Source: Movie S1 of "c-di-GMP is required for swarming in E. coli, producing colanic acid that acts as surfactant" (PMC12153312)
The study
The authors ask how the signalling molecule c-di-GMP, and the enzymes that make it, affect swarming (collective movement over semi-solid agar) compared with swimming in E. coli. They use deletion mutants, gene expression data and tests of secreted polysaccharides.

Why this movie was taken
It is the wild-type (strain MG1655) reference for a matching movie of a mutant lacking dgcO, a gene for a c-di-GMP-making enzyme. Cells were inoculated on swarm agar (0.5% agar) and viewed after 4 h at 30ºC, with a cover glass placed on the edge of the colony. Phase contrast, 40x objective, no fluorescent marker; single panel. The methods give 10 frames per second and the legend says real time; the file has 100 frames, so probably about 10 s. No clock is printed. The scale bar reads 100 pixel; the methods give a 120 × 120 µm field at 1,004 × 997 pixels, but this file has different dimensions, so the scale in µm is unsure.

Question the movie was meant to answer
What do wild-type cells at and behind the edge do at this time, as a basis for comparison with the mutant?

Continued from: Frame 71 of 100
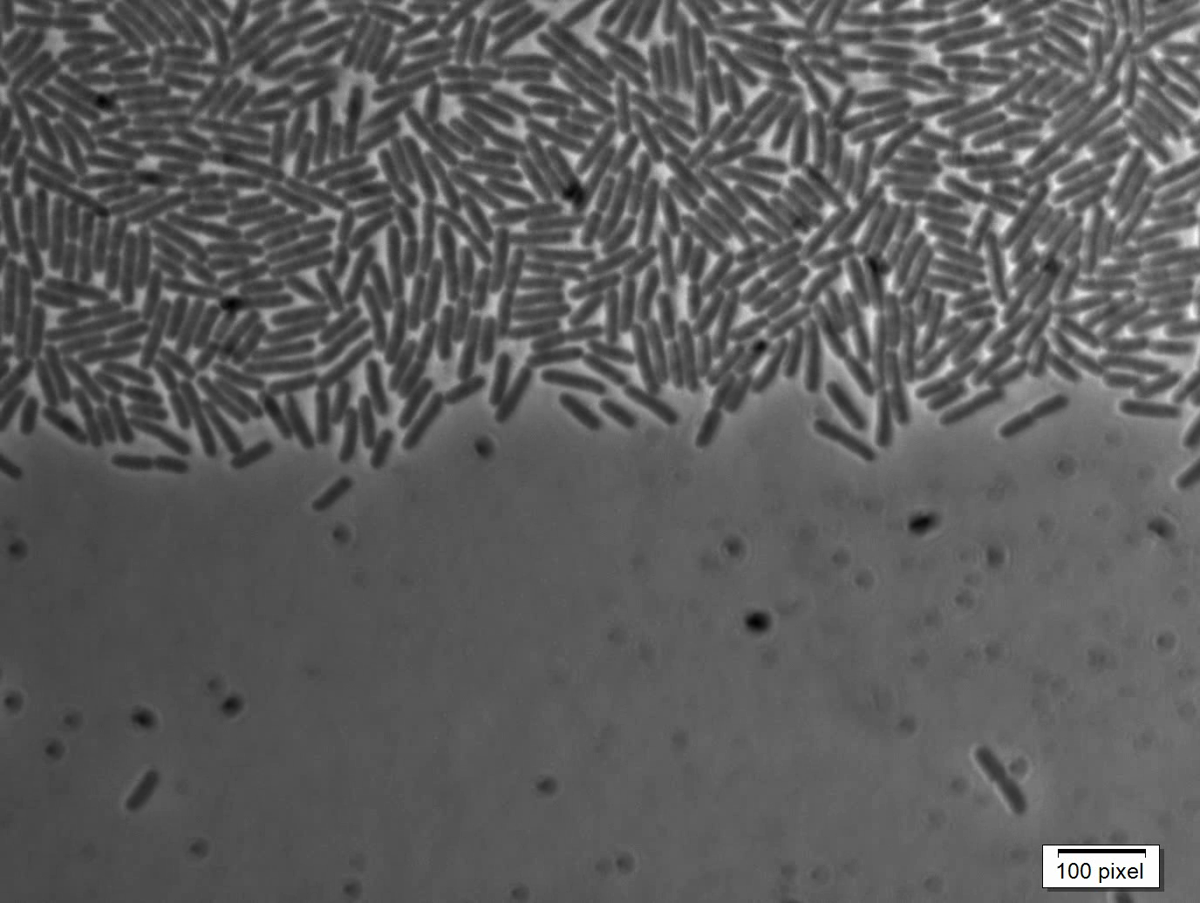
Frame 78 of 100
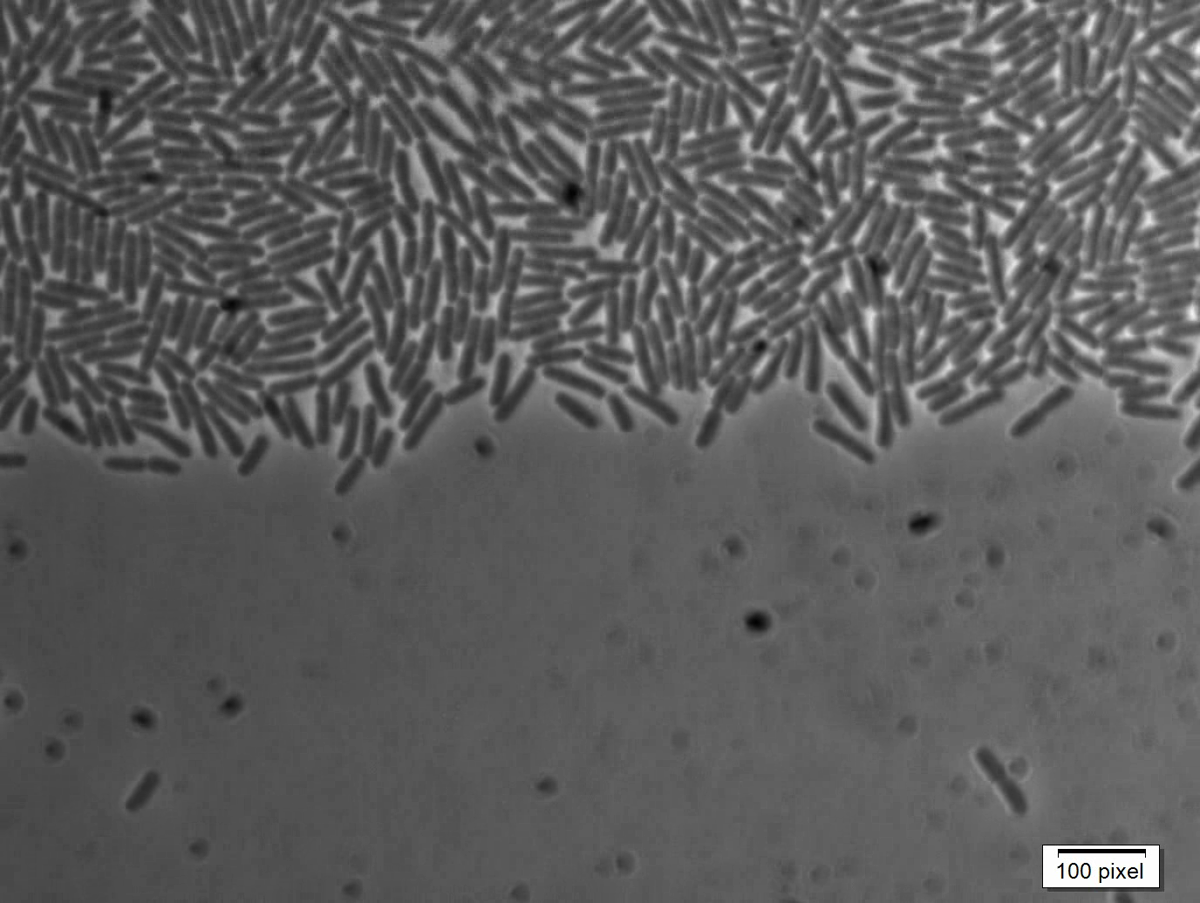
The swarm's stalled inner pocket has loosened: rods roughly two to three cell lengths behind the middle of the rim shift and fill the long-lived gap within about 0.2-0.4 s, while a new gap opens just deeper, beside the persistent crosswise stack. This strengthens the idea that the cells were wedged and needed neighbours to give way, although a change in their own flagellar drive is possible. Deeper, crosswise and upright stacks replace oblique files near the middle, and a long opening appears to their left.

The nearest outlying rod, still at first, moves about half a cell length back to the rim and turns roughly 20° within 0.2 s, then stays against a rim cell. Thrust, inward flow or capillary pull could return it. Over the same 0.2 s a short rod at the left rim swings about 30°, perhaps by shared flow, whereas a short rod near the middle turns about 25° only in the last 0.1 s. The border still does not advance.

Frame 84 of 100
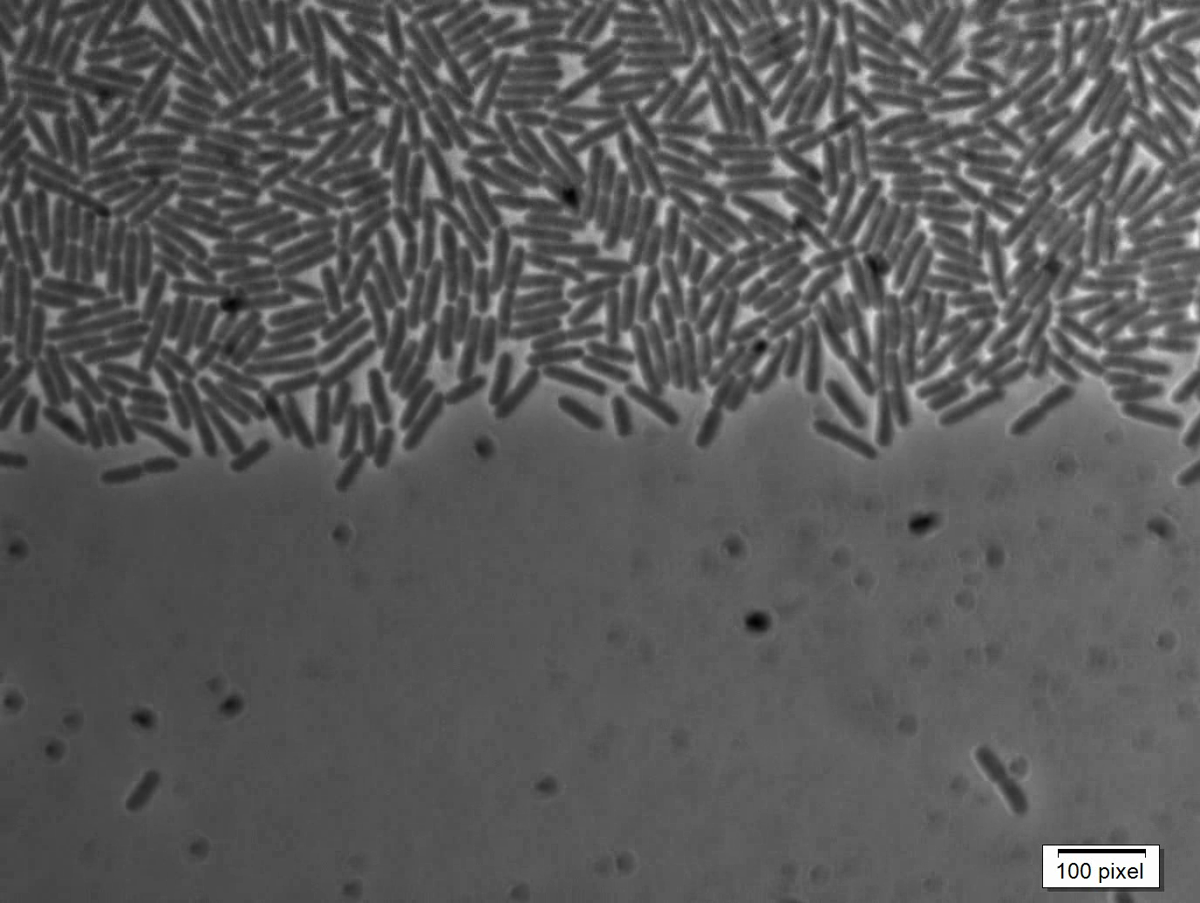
The joined pair at the left rim still moves as a unit: over the first 0.3 s or so both of its halves tilt together by roughly 15°, past parallel with the front, while the pair slides slightly outward. The angle between the halves hardly changes, so the junction behaves as a stiff link here. That fits an incompletely separated division septum, though two cells pressed end to end could look the same. A short rod close by flattens by about 15° over the same early period, which again suggests shared flow. At the far right, a rim rod tilts about 10° away from the row behind it. The outlying rod, its inner end against the rim, swings about 15° toward upright and back without leaving.

Behind the middle of the front, upright rods line up beside the recent gap and fill part of it, yet the crosswise stack next to it still holds: cells can enter a space without unlocking all its neighbours. Deeper crosswise and upright groups break up within 0.6 s, and the long opening to their left narrows. On the left, an upright stack four to five cell lengths back persists, and the border does not advance.

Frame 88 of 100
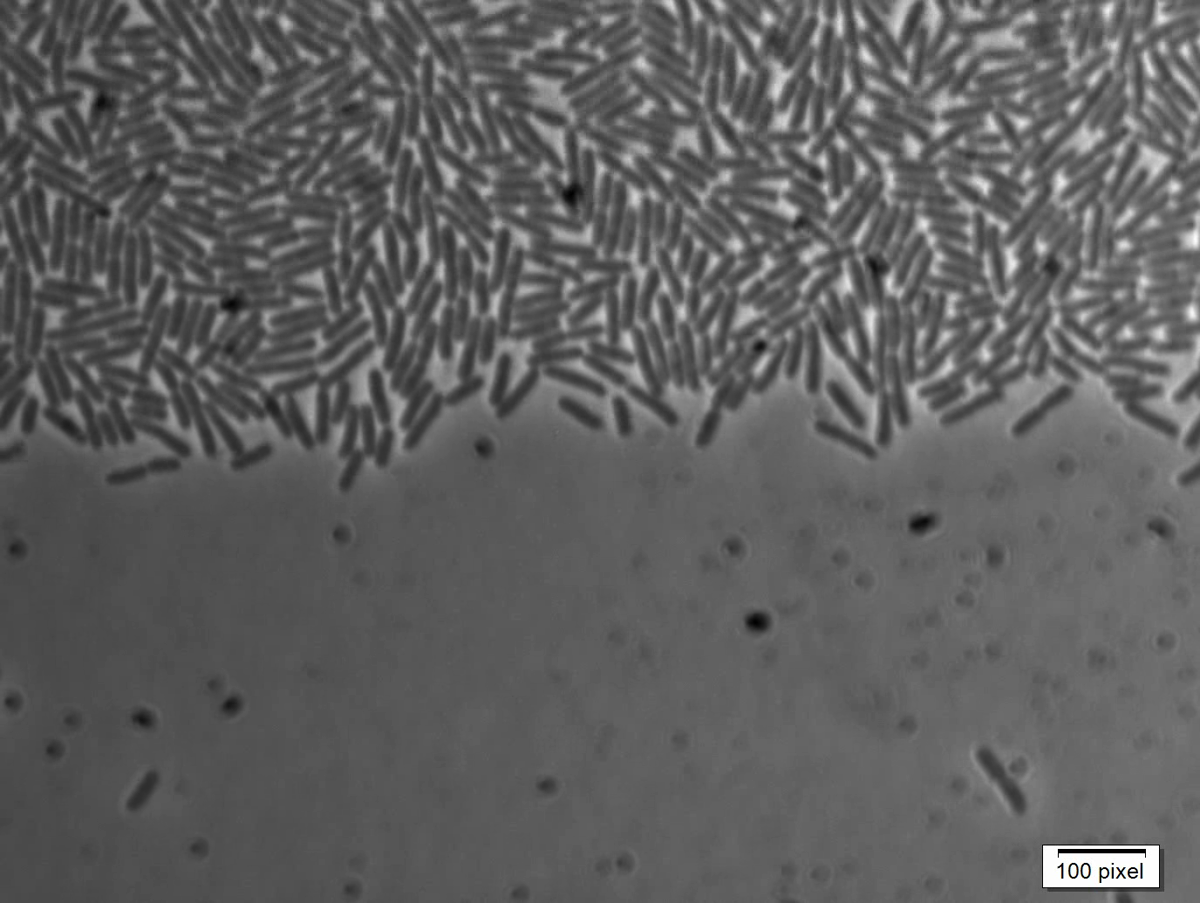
The swarm keeps remixing only where rods have room. In about 0.4 s, crosswise stacks deep behind the middle of the front give way to oblique and upright files, and an opening appears between them near the end. Just outside this active zone, an upright stack survives and a neighbouring rod swings in alongside it, so rearranging cells can feed an aligned group as well as erode it. The crosswise stack nearer the rim still holds. On the left, the upright stack four to five cell lengths back also persists, which again fits wedging, though weak flagellar drive would look similar.

Several rim cells turn without leaving. The short rod near the left-rim pair flattens by roughly another 10-15°, the partly visible far-left rod tilts the opposite way, and the far-right rod tilts about 10° further. The left-rim pair changes little meanwhile, so the shared flow I suggested there now looks less likely than each cell's own thrust or very local currents. The outlying rod wobbles by a few degrees against the rim. The border still does not advance.

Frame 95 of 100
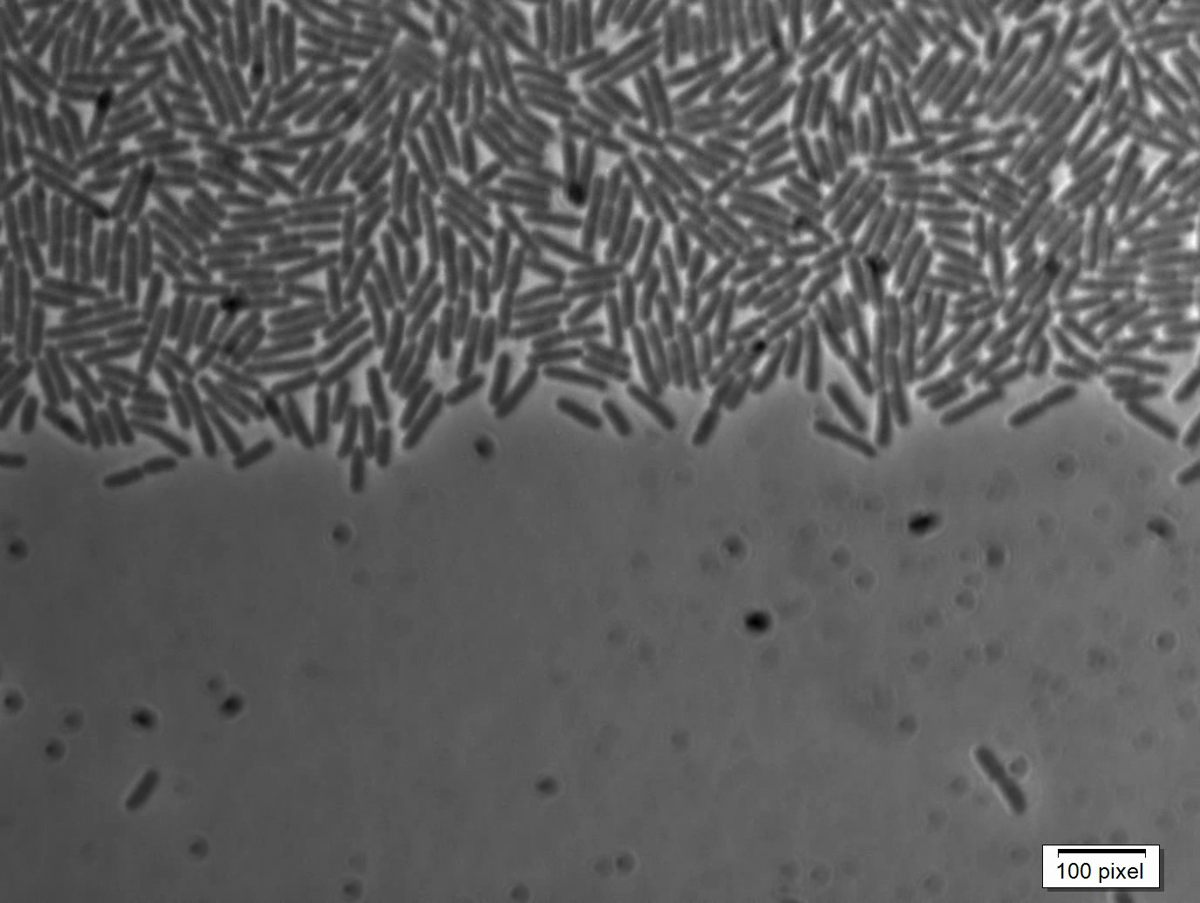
The swarm's mixing reaches outward again behind the middle of the front. About two to three cell lengths from the rim, the pocket that had filled earlier reopens beside the upright stack within 0.2-0.3 s and closes by about 0.5 s as oblique rods move in, while three or four upright rods hold. Nearby, the inner rods of the crosswise stack swing oblique and leave a small triangular gap that stays open; its outer three or so rods keep their places. Groups that had been wedged therefore loosen first on the side facing moving cells, probably because that side still meets their thrust. The upright stack on the left and most outer rows keep their places.

At the rim, the outlying rod that had returned swings about 35° to nearly upright over roughly 0.3 s, late in the interval, with its inner end near the same rim cells. Pivoting at a contact fits flagellar thrust or local flow. A short rod near the middle tilts about 20° earlier, and the far-left rod flattens, so these turns do not share one timing and need no common flow. The border still does not advance.

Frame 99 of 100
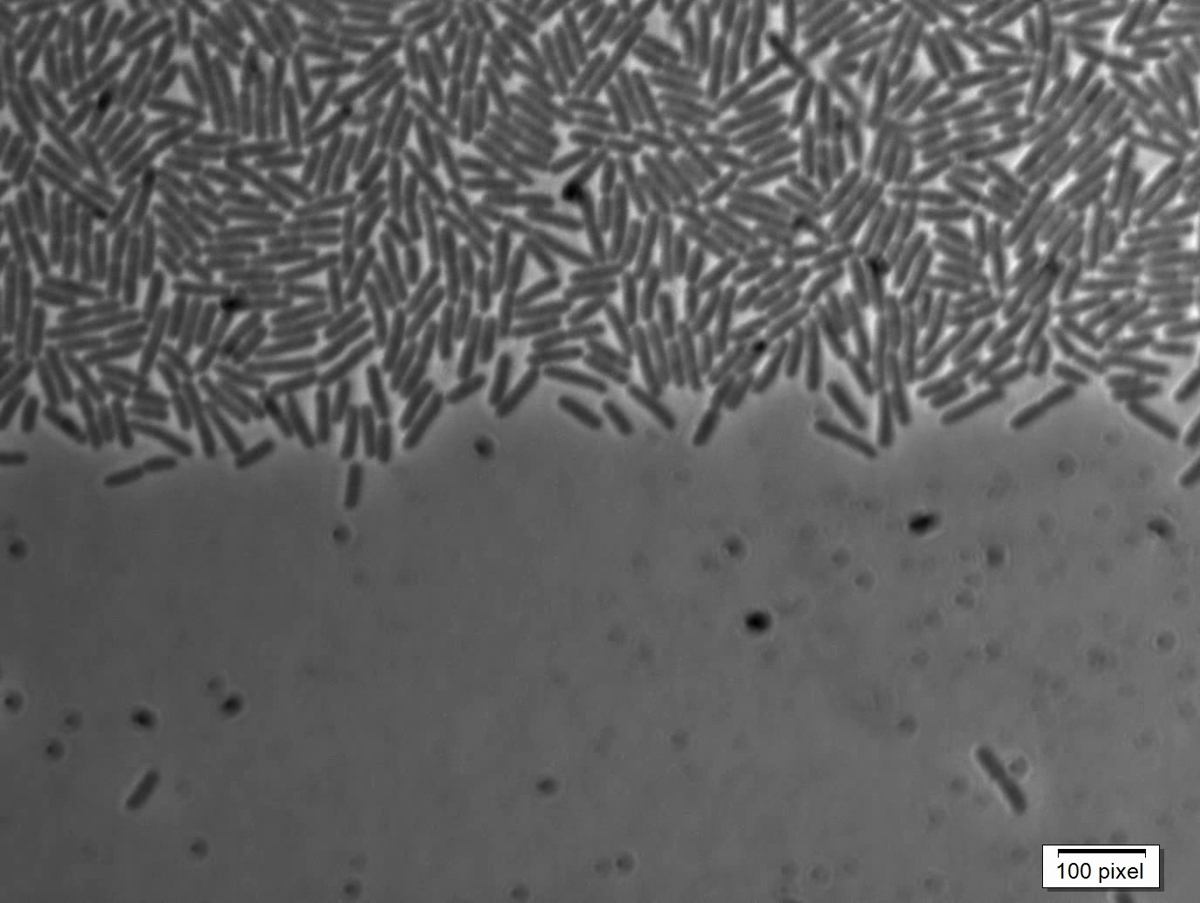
The swarm ends the movie with motile cells still held behind a border they do not push out. The outlying rod detaches again, sliding outward about a third of its length, nearly all in the last step of the recording, while keeping its near-upright heading. Backing straight out after a pause fits the reversals by which jammed E. coli escape in swarms (PMC7326100), though local outflow could do the same. It also weakens simple capillary holding, since liquid must extend at least slightly beyond the rim.

Deeper, the upright stack behind the middle is reduced to a few rods within 0.3-0.4 s. A rod beside it swings oblique and the pocket next to it begins to open again, so the members that had held were only briefly protected. The crosswise stack loses another inner rod as its triangular gap widens, and only its outer few hold. The left upright stack persists.

As a baseline, wild-type cells at this stage mix actively inside while the outer rows stay mostly wedged. About ten seconds is too short to exclude slow advance, and the movie does not report c-di-GMP.

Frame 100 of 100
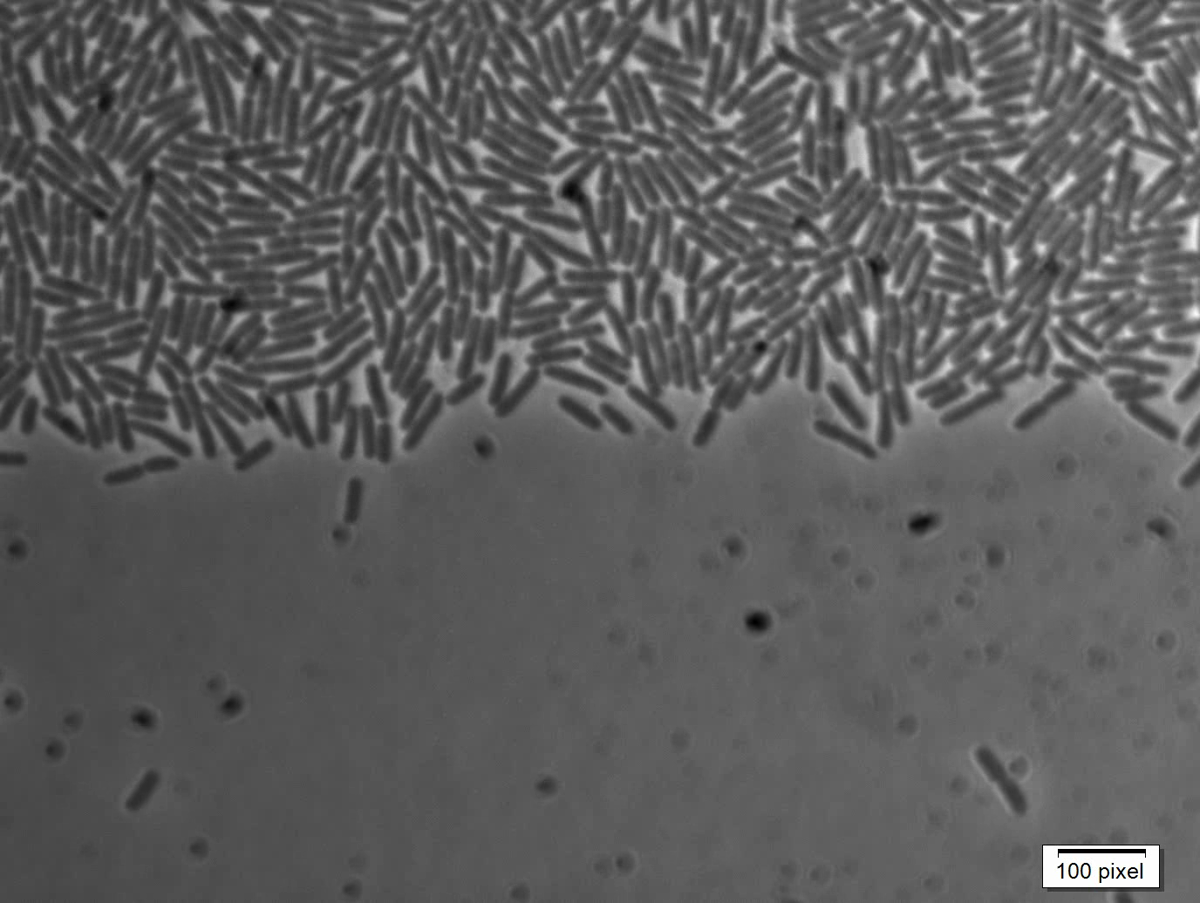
The swarm's outlying cell is probably swimming. It slides outward by nearly another third of its length in one step of the recording, keeping its near-upright heading, just as it did in the step before. Two successive moves along its own axis exceed what thermal motion should give and fit flagellar thrust better than a chance local flow. Both steps probably span more than 0.1 s, because cells across the mixing layer also move almost twice as far as usual in them, so its speed is about one and a half to three body lengths per second. That is slower than E. coli typically swims in bulk liquid, as drag in a thin film would predict. Liquid must reach at least about a cell length beyond the rim, so dryness alone does not explain the stationary border.

Deeper, upright rods part and open a long gap behind the right of centre within the same step. The outer rows and the left upright stack hold their neighbours, and the border stays put. Mixing inside and wedging outside thus persist to the end.

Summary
The swarm mixes inside while its outer rows hold the border. Flagella, not visible here, probably supply the thrust, and contact and fluid pass it between neighbours. By about 0.6 s, rods several cell lengths behind the rim are sliding and exchanging neighbours. Until the end, deep aligned patches form and break up and gaps open and close, often within tenths of a second. Most rods in roughly the outer five cell lengths keep their neighbours (about three to four near the middle, up to six at the left), probably through wedging, a thin film or both. The limit shifts: two to three cell lengths behind the middle of the rim, a pocket opens at about 6 s, fills by about 7.2 s, and reopens briefly near 9 s and again at the end, when inner rods of a long-held crosswise stack also loosen.

Some rim cells turn in place. The nearest outlying rod reaches the rim by 4.9 s, leaves by 5.8 s, returns by 7.4 s and slides outward at 9.8-9.9 s. Flagellar thrust probably moves it, though local flow remains possible. Two farther rods never move, and the border does not visibly advance. Times assume even 0.1 s frames; nearly a third of the steps look about twice as long, so the true span may be nearer 13 s and speeds read from single steps could be half as large.

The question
The movie answers the question partly. It shows clearly, for this field, that wild-type cells behind the edge are actively motile while most edge cells stay in place or only pivot. The deep rearrangements appear in frames 1-29 and continue through frame 100; the border keeps almost the same outline in frames 1, 52 and 100. Frames 52, 78 and 100 show the exceptional outlying cell.

In the matching ΔdgcO movie, active mixing begins only about two to three cell lengths behind the rim, against about five here. That is one field per strain, so film depth, field choice or the cover glass could account for it, and without a c-di-GMP reporter it cannot be assigned to DgcO. The with-glucose Movie S4 is this same recording, so it is not a replicate. Ten seconds or so could also miss slow advance.

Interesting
1. A left-side upright stack four to five cell lengths back keeps its place throughout, close to cells that remix. Wedging may stop thrust from reaching the border. I am confident of the contrast, unsure of the cause. Tracking cells with labelled flagella, while measuring film depth and adding a little liquid, would separate jamming from weak drive and thin film.

2. The nearest outlying rod turns and moves repeatedly but stays within about one cell length of the rim, while farther rods are fixed. The swarm may maintain a narrow liquid fringe. Its two departures, one pivoting away and one backing straight out, resemble the ways jammed E. coli escape in swarms (PMC7326100), where cells stuck to the surface ahead of the edge are also described. Confidence is moderate, resting on one mobile cell. Fluorescent dye or beads ahead of the front, and a paralysed-flagella strain mixed in, would test fringe and flow.

3. A joined pair at the left rim rocks back and forth by 15-20° between frames 52 and 100, yet the angle between its halves stays within about 10°. Late-dividing cells may therefore move as one stiff unit, pushed by either half or by flow. Confidence is moderate for the rigid turning and low for the cause, since two separate cells touching could look similar. Membrane and FtsZ labels would decide.

